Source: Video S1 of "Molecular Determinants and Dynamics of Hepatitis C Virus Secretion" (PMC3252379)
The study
The authors combine RNA interference against host membrane-trafficking genes with live imaging of the hepatitis C virus (HCV) core (capsid) protein, to study how the virus leaves human liver-derived cells.

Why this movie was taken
It is part of the first description of a tagged virus in living cells. Huh-7.5 human hepatoma cells were electroporated with RNA of an infectious HCV (J6/JFH-1 type) carrying a tetracysteine tag in core (TC-core). About 72 h later they were stained with ReAsH, a dye that binds the tag, and imaged live on a spinning disk confocal microscope at 37°C. No drug or gene silencing is described for this movie. Single grey-scale panel; bright signal is ReAsH-labelled core, and no other structure is marked. The printed clock runs from 0 to 305 s over 62 frames, about 5 s per frame, although the paper states one exposure every 2 s; the clock is used here. Scale bar 10 µm.

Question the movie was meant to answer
Do labelled core spots change position over a few minutes in living cells, and if so, how?

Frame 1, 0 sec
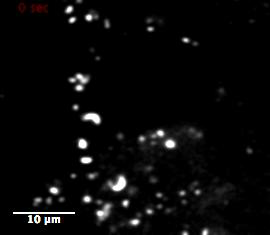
These human hepatoma cells have been making hepatitis C virus for about three days, and the tetracysteine-tagged core, the capsid protein, shows where they hold it. From other work, core is cut from the viral polyprotein at the ER, matures and moves onto the surface of lipid droplets. It is then drawn back to adjoining ER membranes, where it packages viral RNA and buds into the lumen. Enveloped particles leave through the secretory pathway, which in many cells relies on motors carrying vesicles along microtubules. The movie asks whether core structures stay anchored or travel over minutes, and in what manner.

At the start, core is concentrated in discrete structures rather than spread evenly. Several are large and intense, including two crescents, the longer about 3 µm, a shape expected if core coats part of a lipid droplet, though droplets are unmarked. Many smaller, dimmer puncta lie among them; these could be transported virus, small core deposits or droplets, and blur hides their true size, since a virion is only tens of nanometres across. Faint haze among the lower puncta may be ER-associated core or background dye. The spots partly border a large core-poor area, possibly a nucleus. Motion cannot yet be judged.

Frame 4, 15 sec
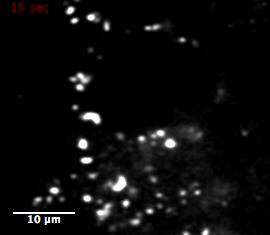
Core now separates into a largely anchored pool and a small travelling one. The large deposits, including both crescents and most puncta near them, hold position and shape for 15 s, as expected if core sits on lipid droplets or ER-attached assembly sites too big or tethered to move quickly.

By contrast, one isolated dim punctum at the core-poor periphery advances at every step along a nearly straight path, covering about 3 µm, or 0.2 µm/s on average. Random diffusion rarely gives such persistence, so a motor is probably pulling its carrier along a microtubule, though no track is marked and the interval is short. A very faint spot on the opposite side seems to travel a similar distance.

Along the upper border, two puncta about 1.5 µm apart come to lie end to end between 5 and 10 s and stay so, while the dimmer brightens, perhaps by entering focus. This shows contact or overlap, not fusion. Whether moving core is enveloped virus remains unknown.

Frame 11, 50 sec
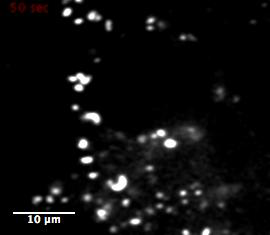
The travelling core punctum shows that its transport is intermittent. It runs along the edge of the core-poor area for another 5 µm or so between 15 and 30 s, at about 0.3 µm/s, then slows and is parked by 40 s, roughly 3 µm from a diffuse core patch. Persistent motion followed by arrest fits a motor-driven carrier that detaches from its microtubule, meets an obstacle or docks; which of these happened is not visible, and nothing shows virus being released. A second, fainter punctum behaves alike: it crosses about 4 µm of the outer cytoplasm from 15 to 40 s, roughly 0.15 µm/s, and stops at the margin of a core haze, though its identity is less sure in the last steps.

The paired puncta along the upper border stay about 1.1-1.3 µm apart while one swings back by nearly a right angle, mostly before 30 s, restoring their starting arrangement. They therefore remain distinct rather than fusing, perhaps tethered or carried by the same moving membrane.

Most large deposits still hold position, supporting an anchored pool. The lower crescent looks more cup-like as a neighbouring dim patch joins its outline. Across the field most puncta and the haze have brightened since the start while a scattered few dim in place; bleaching cannot do both, so the optical section has probably shifted in depth through the cells.

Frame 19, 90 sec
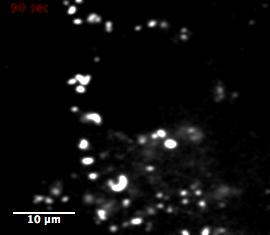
The mobile core pool now shows slow local rearrangement rather than long runs. The upper-border pair comes apart: from about 55 s one punctum moves off in small uneven steps, opening the gap from about 1.1 to 2.5 µm by 90 s, at roughly 0.05 µm/s. That is several times slower than the earlier traveller, and weakens my suggestion that they were tethered or shared a carrier. They could have been neighbours on a crowded ER or cytoskeletal region, with brief motor pulls or hindered diffusion separating them. Nearby, another bright spot's smeared neighbour swings about a quarter turn around it by 65 s, staying within roughly 1.3 µm, so it may still be confined.

The former traveller stays parked, wandering only about half a micrometre, so its arrest is prolonged. Both crescents and most large deposits also hold position. Lower down, one punctum brightens almost in place while another fades and spreads, which uniform bleaching cannot explain; vertical movement through focus is likelier than rapid core gain or loss.

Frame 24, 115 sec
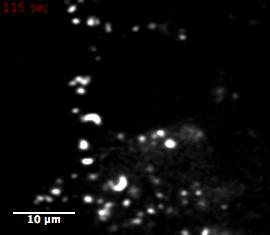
Over this interval core is mostly held in place, and its main visible change is in depth rather than in travel. From about 105 s most puncta and the haze dim together across the field, while a scattered minority sharpen at the same moment and several recover the look they had at the start. One shared change with both signs is best explained by the whole optical section shifting in depth through the cells, with slow bleaching underneath, rather than by many core structures moving or losing core at once.

The crescents fit this reading: both stay put, but the upper one's faint arm fills in while one arm of the lower one fades. A core coat curved around a droplet surface would show a different arc at each depth, although droplets remain unmarked. Beside the core-poor area, a faint punctum gradually reappears where one had faded in the first minute, roughly 1.7 µm from an existing dim one, so it returned to focus rather than arrived.

The former traveller remains parked near the diffuse patch, and the separated upper-border pair widens only slightly, to about 2.7 µm. No long run is evident, so rapid transport appears to be infrequent.

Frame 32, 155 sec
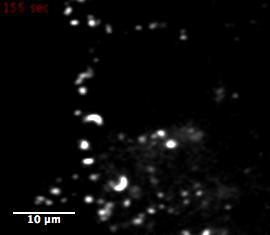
A multi-lobed core deposit on the border of the core-poor area, just above the upper crescent, abruptly changes shape, so large deposits can stay in place yet deform. It holds a compact zigzag until 135 s, becomes a slanting chain at 140 s, partly refolds at 145 s, then opens again and dims while its upper end bends away from the crescent. Each end shifts only about 1 to 1.5 µm and the lobes stay connected or overlapping, which suggests several core-bearing patches on linked droplets or ER, probably pulled by a motor or by membrane movement. The back-and-forth argues against a single one-way pull. The adjacent round spot and the crescent stay bright, so the deposit's stronger dimming probably includes a tilt out of focus as well as any general bleaching.

Along the upper border, one punctum swings aside by about 0.7 µm near 130 s and largely returns, as if tethered. The separated pair's gap grows to about 3 µm, then falls to 2.3 µm, which favours confined wandering over the directed separation I considered earlier. The former traveller remains parked, and I see no long run.

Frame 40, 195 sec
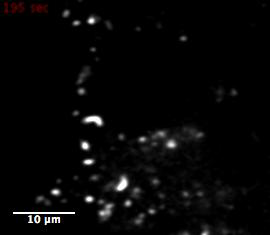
The multi-lobed core deposit changes shape again, and this time its round neighbour moves with it, hinting at a link. By 165 s the neighbour and the deposit's near end have both shifted about 0.45 µm away from the crescent; between 175 and 180 s both drop back, just as the deposit straightens from zigzag into a slanting rod. The crescent does not share the movement. This parallel shift suggests a shared membrane or cytoskeletal pull on both, though local flow could do the same. Their later dimming adds no evidence for a link, because spots more than 15 µm away dim with them while a few others sharpen, as when the optical section shifts in depth.

Along the upper border, the member of the separated pair that had stayed behind moves nearly 2 µm outward from the core-poor area between 155 and 175 s, about 0.1 µm/s, while fading, and is lost by 190 s. That exceeds the confined wandering I favoured, but leaving the focal plane is likelier than secretion.

Elsewhere, one bright cytoplasmic punctum blurs as a neighbour sharpens, part of the same change in depth; bleaching may add to the widespread dimming. The former traveller shifts only about half a micrometre and remains parked.

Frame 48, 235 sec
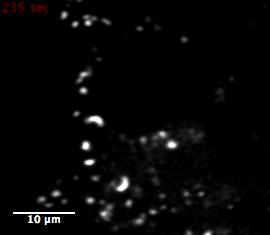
The parked core traveller moves again, so its arrest was a pause rather than permanent docking. The isolated punctum I take to be that traveller jumps about 1.5 µm between 195 and 200 s, roughly 0.3 µm/s as in its first run, then adds only about 0.7 µm by 235 s. A brief motor pull on a microtubule, followed by detachment or an obstacle, would explain this, although no track is marked.

From about 215 s core structures recover across much of the field at once. The multi-lobed deposit regains its zigzag, it and its round neighbour brighten, and two cytoplasmic spots far from them brighten in step, while some that had sharpened blur again. The optical section has therefore probably moved back, and the earlier dimming was largely not core loss. The upper-border punctum that had faded after moving outward also reappears faintly near where it was last seen, which weighs against its having been secreted.

Along the upper border, a smaller lobe reappears beside a bright spot from about 215 s. The nearby elongated deposit turns to lie along the border, so they form a broken arc by 230 s that resolves into separate puncta at 235 s. These are probably clustered structures rearranging; fission is not shown. Both crescents stay anchored, the lower again looking cup-like.

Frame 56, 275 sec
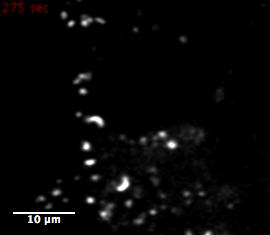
Core along the upper border now moves as a loose group. Several puncta and the elongated deposit creep the same way by about 0.5-1 µm over 40 s, roughly 0.02 µm/s, while the outermost punctum and both crescents hold still, so stage drift is not the cause. Slow movement of shared cytoplasm, ER or cytoskeleton would carry neighbours together like this. The central puncta also close up again, which supports my reading of a rearranging cluster rather than fission.

The faint punctum near the diffuse patch, which I take to be the former traveller, moves away by about 2 µm up to 260 s, at about 0.08 µm/s, then slips back by roughly 0.8 µm while dimming almost to background. Such reversal fits opposing motors or a loosely tethered carrier, though its identity is uncertain.

The multi-lobed deposit flattens in place. It and its round neighbour brighten around 250-260 s and dim by 275 s, but so do separate spots far across the cell, so this is a shared change of focus and says nothing about a link between the two or about core loss.

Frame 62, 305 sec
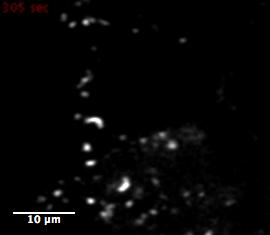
Core ends the movie largely anchored, with slow local rearrangement and no new long run. The multi-lobed deposit turns from a flattened zigzag into a slanting chain, mostly by 285 s, as its lower end shifts about 0.7 µm and its round neighbour about 0.3-0.4 µm toward the nearly stationary crescent. This is their second shared lateral movement, which modestly favours a common membrane or cytoskeletal link over chance. Local flow remains possible, and because spots across the field dim at the same time, part of the new outline may be a different depth of the same structure.

Along the upper border, the elongated deposit reverses: it moves back about 0.7 µm, roughly 0.02 µm/s, undoing most of its earlier creep, while its neighbours move less. The group is therefore loosely coupled and wanders to and fro rather than being exported in one direction. One dim punctum nearly vanishes by 285-290 s and returns in place, which bleaching cannot explain. The faint former traveller can no longer be followed confidently.

Over five minutes, core spots do move: a few in brief runs probably driven by motors, others by slow creep or wobbling in place. The movie cannot show which carry enveloped virus, and it shows no secretion.

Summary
In these hepatoma cells, HCV core is divided between a large, nearly fixed pool and a few mobile puncta. In other live-imaging work, core forms caps on large, nearly immotile lipid droplets, and separate small core puncta travel along microtubules (PMC3197604). The fixed pool here probably represents such droplet or adjoining ER sites, though neither is marked. Both crescents and most large deposits keep their neighbourhoods throughout, creeping only about 0.4-0.9 µm between 0 and 305 s, largely in one shared direction.

One isolated punctum runs about 8-9 µm along the core-poor area, possibly a nucleus, from 0 to about 40 s at 0.2-0.3 µm/s. It parks beside a diffuse core patch, probably jumps again at 195-200 s, and is later lost. A second, fainter punctum crosses about 4 µm at 15-40 s. This stop-and-go travel suggests motors on microtubules. Upper-border puncta separate slowly after 55 s; several creep together at 235-275 s, and the elongated one then moves back. A multi-lobed deposit changes shape in place at 135-155, 175-180 and about 285 s. Brightness changes are shared across the field, with most spots dimming around 195-210 and 285-305 s while a few sharpen, so they reflect mainly a shifting optical section plus bleaching, not core gain or loss. No virus release is seen.

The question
Yes: some labelled core spots change position within minutes, in different ways. A rare punctum makes a fast, directed run with pauses (0-50 s, and probably 195-200 s). Others creep, wander or rearrange locally (55-90 s, and to and fro at 235-305 s along the upper border). Most large deposits barely move (compare 0 and 305 s).

The movie answers clearly whether core moves, but only partly how. Directed transport rests mainly on one dim punctum in one field, with a fainter second one. Microtubules, motors, membranes and viral envelopes are unmarked; elsewhere, nocodazole reduced the motion of comparable core puncta (PMC3197604), which supports the microtubule reading without proving it here. Five-second sampling can miss brief runs, and the shifting depth can look like appearance, loss or change of shape. Which spots are virions remains unknown.

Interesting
1. The traveller stays beside a diffuse core patch for over two minutes, then probably moves on past it. The patch could be an ER or Golgi region that holds or receives core, or the proximity could be chance. In other work, core did not reproducibly overlap ER-exit, intermediate-compartment or Golgi markers (PMC3197604), so confidence is low. Marking ER, Golgi and microtubules, tracking many puncta, and adding nocodazole would test this.

2. The multi-lobed deposit and its round neighbour shift together by about 0.45 µm at 165-180 s, and less clearly at 275-305 s, while the nearby crescent does not follow. They may share an ER membrane, linked droplets or a cytoskeletal pull, although local flow could do the same. Their shared dimming is not evidence, because distant spots dim with them. Confidence is low to moderate for the coupling and low for its cause. Fast 3D imaging with droplet and ER markers, or laser cutting between them, would test it.

3. Both crescents remain one-sided for five minutes, though their arms look fuller or thinner as the depth of the section changes. Core may stably cap part of a droplet, perhaps where it meets the ER, as caps facing ER-like core were seen on marked droplets (PMC3197604). Confidence is high for the persistent one-sided shape and moderate for the cap. Droplet dye with super-resolution or correlative electron microscopy would show the geometry, and photobleaching half a crescent would show whether core exchanges.

